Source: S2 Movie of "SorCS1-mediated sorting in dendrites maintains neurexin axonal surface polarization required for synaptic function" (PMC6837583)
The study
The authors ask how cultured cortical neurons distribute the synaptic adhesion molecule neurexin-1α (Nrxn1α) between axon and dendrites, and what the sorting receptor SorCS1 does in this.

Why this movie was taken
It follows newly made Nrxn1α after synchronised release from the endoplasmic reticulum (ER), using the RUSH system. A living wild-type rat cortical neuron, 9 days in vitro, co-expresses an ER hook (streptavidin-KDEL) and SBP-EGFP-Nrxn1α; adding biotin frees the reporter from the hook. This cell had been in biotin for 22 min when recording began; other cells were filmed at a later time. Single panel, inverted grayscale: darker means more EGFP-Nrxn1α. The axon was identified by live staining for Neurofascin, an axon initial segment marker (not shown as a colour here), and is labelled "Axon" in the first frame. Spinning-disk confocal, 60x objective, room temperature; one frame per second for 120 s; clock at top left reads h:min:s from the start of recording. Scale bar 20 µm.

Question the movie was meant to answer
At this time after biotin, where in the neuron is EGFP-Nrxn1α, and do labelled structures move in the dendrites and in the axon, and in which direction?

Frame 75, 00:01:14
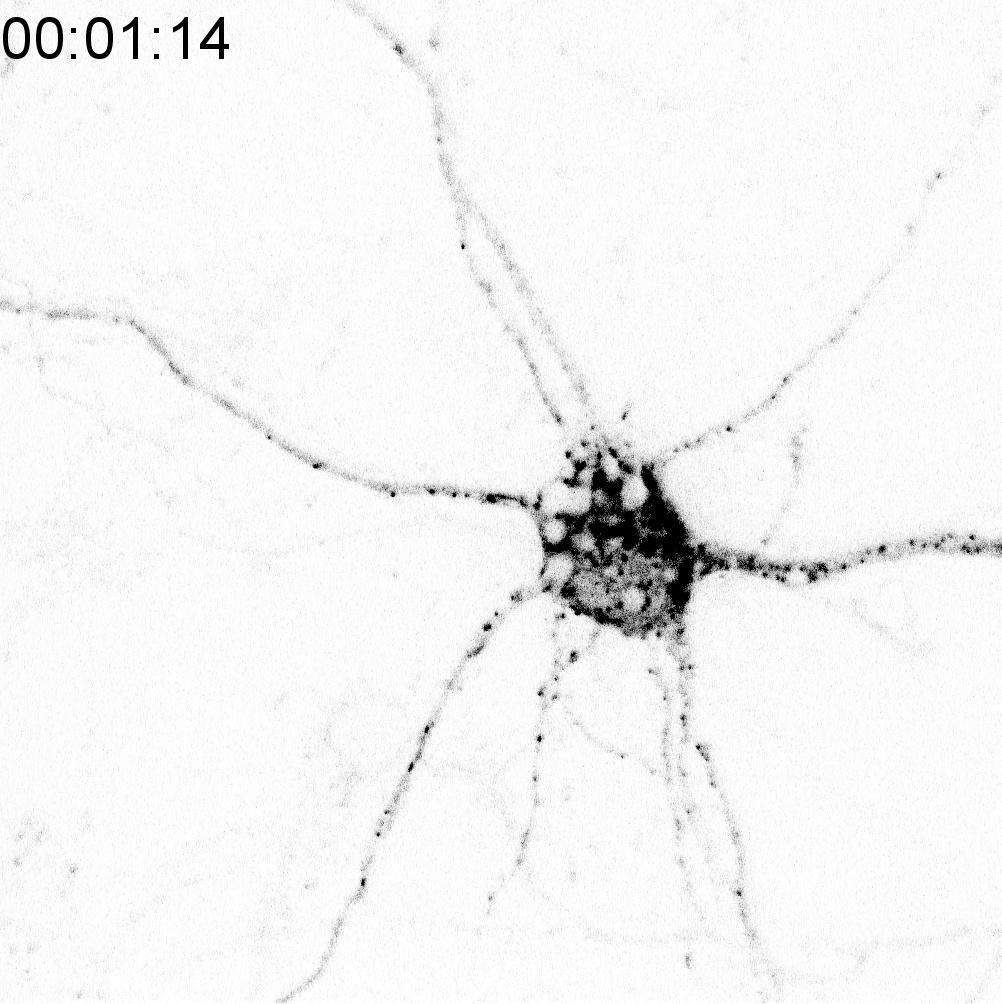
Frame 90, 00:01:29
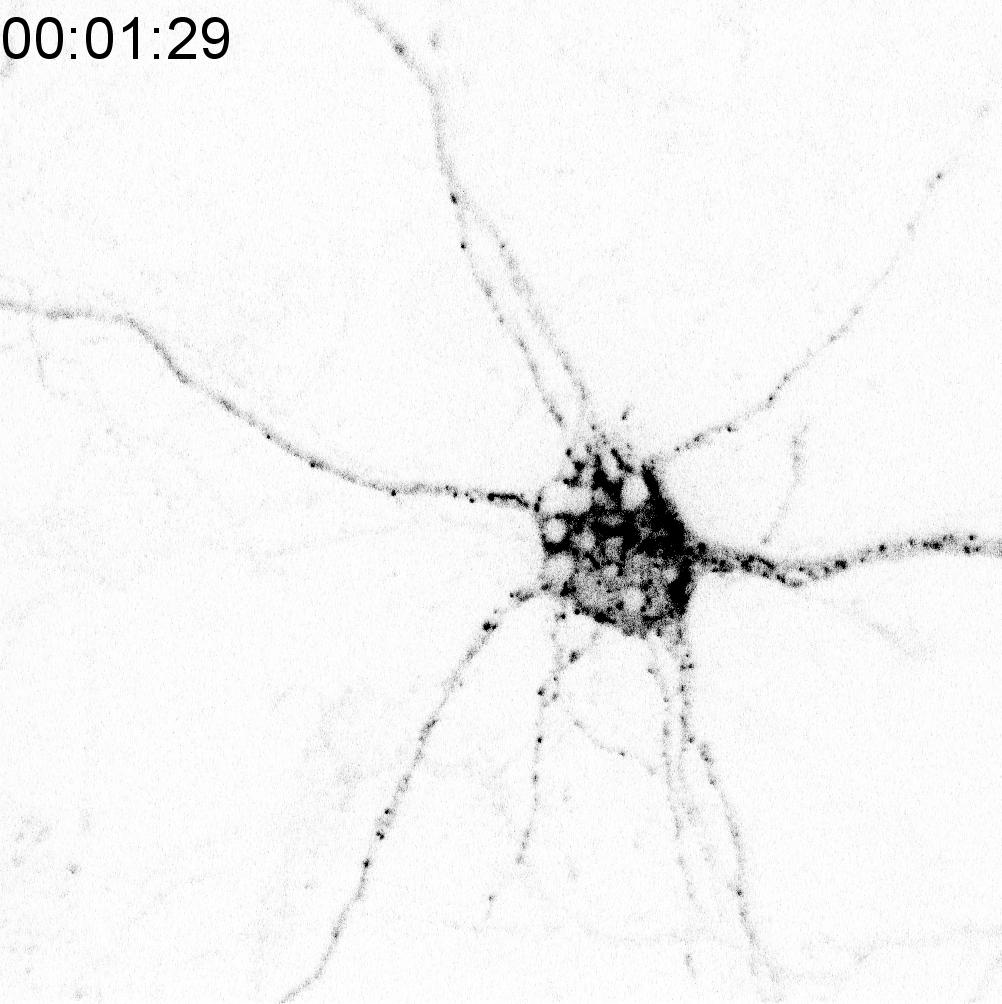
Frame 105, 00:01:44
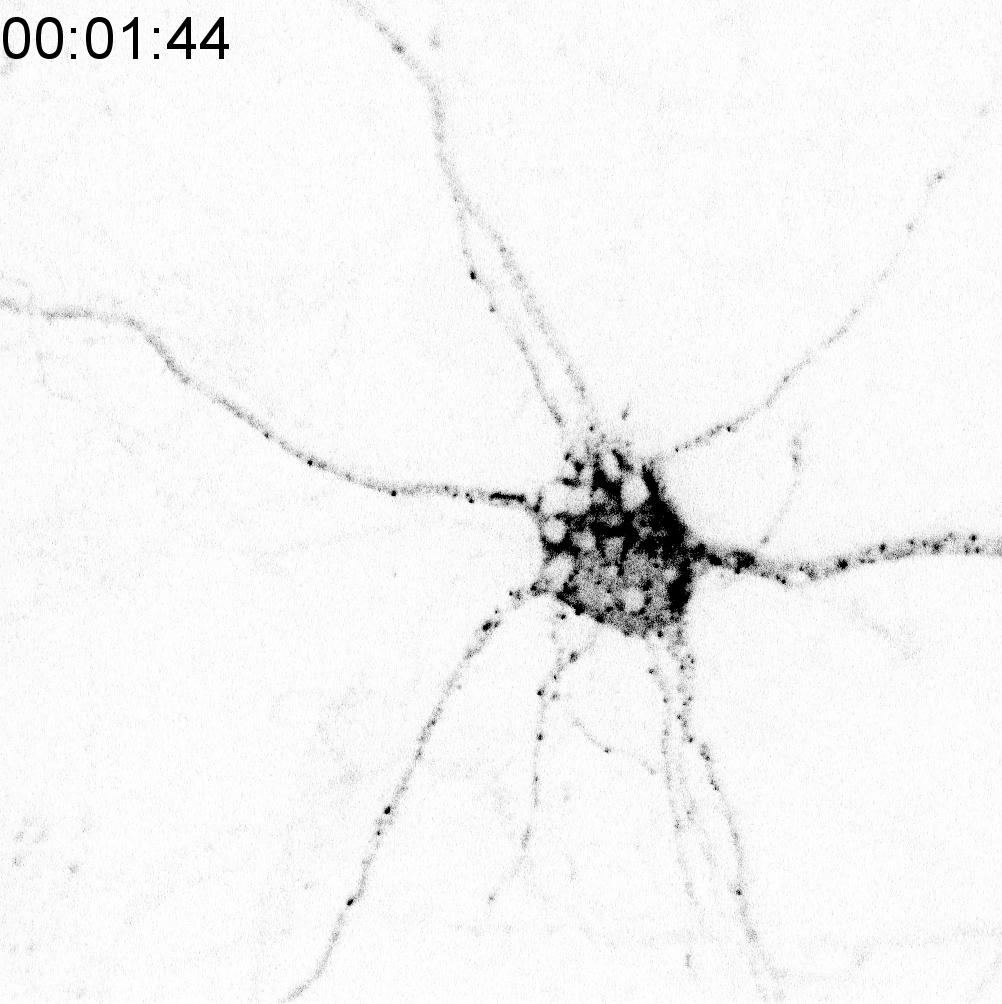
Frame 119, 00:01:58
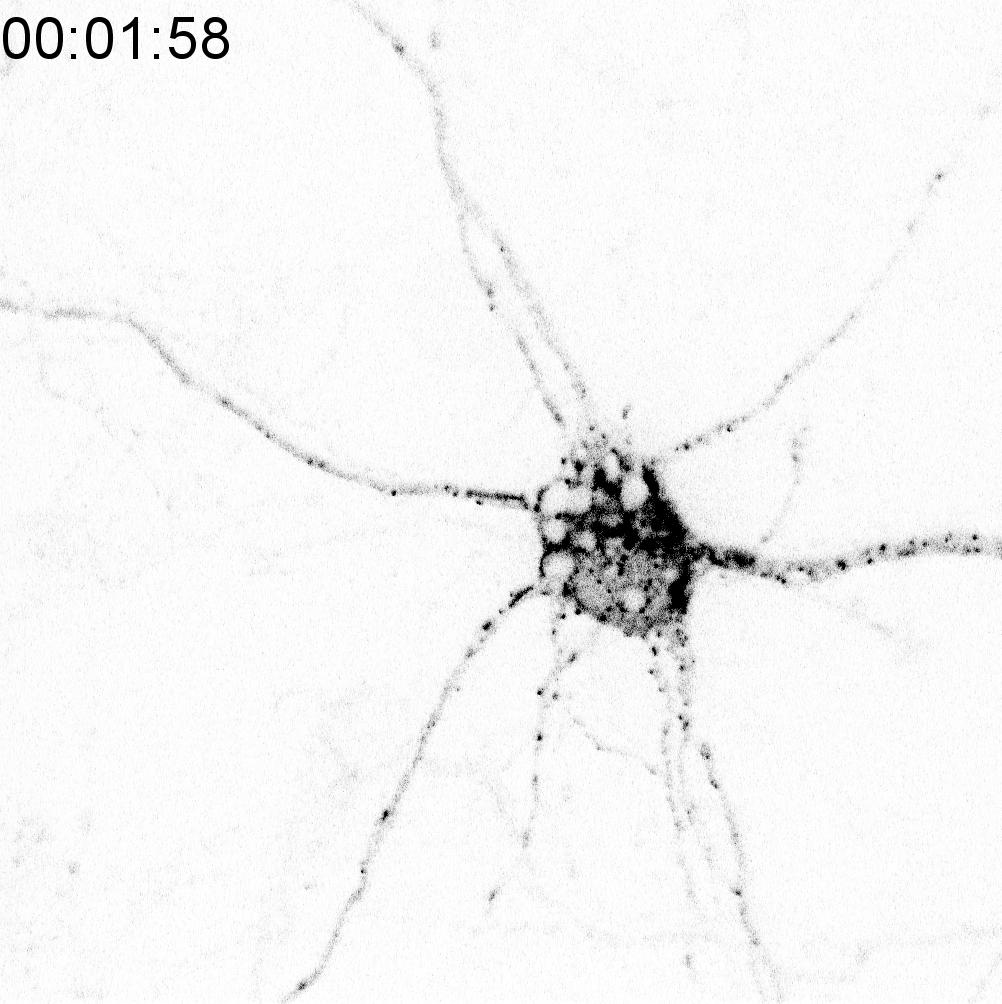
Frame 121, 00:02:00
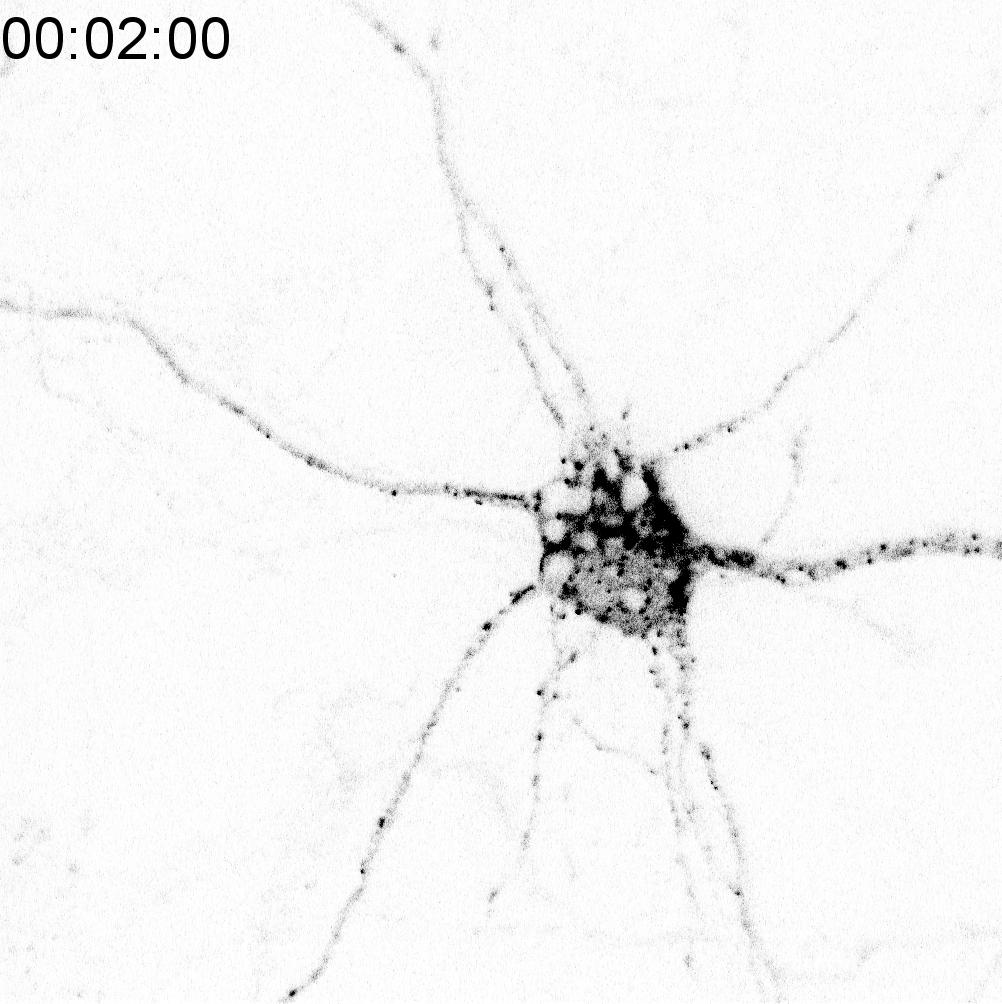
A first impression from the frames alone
Several dendrite entrances change from separate puncta to elongated streaks within the same half-minute or so. Seen: the base of the long dendrite is a row of short dashes and puncta at first and becomes a more continuous dark streak from about frame 75. The thick dendrite base condenses from about frame 83-97, and a streak appears at the descending dendrite base by about frames 100-117. The notes treat these as separate local events. Inference: their near coincidence suggests a cell-wide change, such as the synchronised cohort reaching Golgi exit and leaving in tubular carriers about 23 min after biotin. A cell-wide stress or light response that tubulates membranes is a serious alternative.

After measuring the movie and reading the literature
Late streaks are mostly moving or existing bodies
In one filmed neuron, long bright neurexin-filled bodies become clearer at several neurite bases late in the movie, but of the three bases named one already held such a body at the start, one received a body that appears to come from the dendrite and then another from the cell-body edge, and one formed a clump, so a cell-wide switch is not shown.

What cannot be tested comes first: there is one cell, no organelle marker, no light-dose control and no second recording near 22 min after biotin. The cause of the late streaks is therefore inferred, and nothing below extends beyond this neuron.

The streaks are real at two of the three named bases. Their histories differ. In the left dendrite a long bright body is present at frame 1, lengthens and shortens, and by frames 91-109 lies nearer the soma as a smooth rod, about as long as at frames 43-49. In the descending dendrite a rod moves inward to the soma at frames 82-92. It probably came from farther out, but that track crosses a fixed blob and my tracker favoured inward steps. A second tubule appears at the soma edge from about frame 108 and then in the dendrite. The thick dendrite forms a clump. Long bodies existed earlier in the left base and the outer thick dendrite, but the descending base did become more elongated, so the reader's "at all bases" refutation is only partly met.

Is it one event? The three named bases are not significantly correlated (p 0.12-0.32). Several results go the other way: left and descending bases correlate at 0.40-0.70, the three-base step reaches p 0.02 at one of three thresholds, the six-base tests reach p 0.0015-0.047, and three bases step at frames 83-85 at the middle threshold, while two others follow at 105-109. These p values are uncorrected and the split came from the finding. Distal segments and S3 show no pooled step, though one of five and three of seven segments rise. Uniform dimming does not create the effect. A small shared change remains possible.

Golgi exit is not supported as its cause: one streak is inbound, one body pre-exists, and in the single S1 cell the Golgi-like ribbons are only forming at 20-25 min. Imaging at about 20 C should slow exit, although it does not stop transport by two hours. A light response is not excluded.

The best reading is several large mobile carriers acting mostly independently. The nearest opened paper, PMC4021352, reports bidirectional ER-to-Golgi carriers whose shape depends on motors, in other cells. The source counts moving dendritic vesicles in Fig 2 but, in passages read, not their shape. S3 Fig was not available to open.

Deciding test: Golgi and ERGIC markers, several cells, staggered starts after biotin and matched light dose.

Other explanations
1. Cell-wide onset of tubular Golgi exit about 23 min after biotin, ~10%. For: the against-list above; one tubule comes from the soma edge. Against: at 1 of 3 bases the first streak is inbound and at 1 of 3 the body pre-exists; in S1 (1 cell, other microscope) Golgi-like ribbons only form 20-25 min after biotin; ~20 C slows trans-Golgi exit (established knowledge), though later transport does proceed in S3. Golgi exit itself untested.
2. Light or stress response, ~15%. For: late in illumination, shared small rise, vacuoles in the soma from frame 1. Against: no pooled step in S3, a different cell and stage. No dose test possible.
3. Display, bleaching, focus or threshold effect, ~7%. For: display saturation, and soma high-frequency fraction 0.26->0.31. Against: dimming control, drift under 2 px, no pooled distal step.

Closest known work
Nearest opened besides the source: PMC4021352 (passages): ER-to-Golgi carriers move both ways on microtubules, motors control their shape, and dynein depletion makes them tubulate. Not neurons or neurexin. Left as new: only that neurexin carriers at several bases of one neuron look longer within about 30 s.
PMC6837583 (source, opened): same movie; bidirectional dendritic vesicles, no shape or cross-dendrite timing in passages read.
PMC7390636 (opened, passages): RUSH cargo leaves the ER in Rab1-dependent, mostly round carriers in cell lines.
PMC7726432 (opened, passages): rodent Golgi outposts lie mainly in proximal primary dendrites.
PMC9682837 and PMC5624785: abstracts in search results only.

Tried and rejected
Rectangular ROIs were replaced by path masks because soma edge dominated. Uniform bleaching rejected as cause. Distal segments and S3 as controls gave no pooled step; the method does register the visible left and descending streaks. Searches found no paper on synchronised tubulation of neurexin carriers. Not run, because calls ran out: unbiased tracking of the inward rod, and visual check of S3 paths.

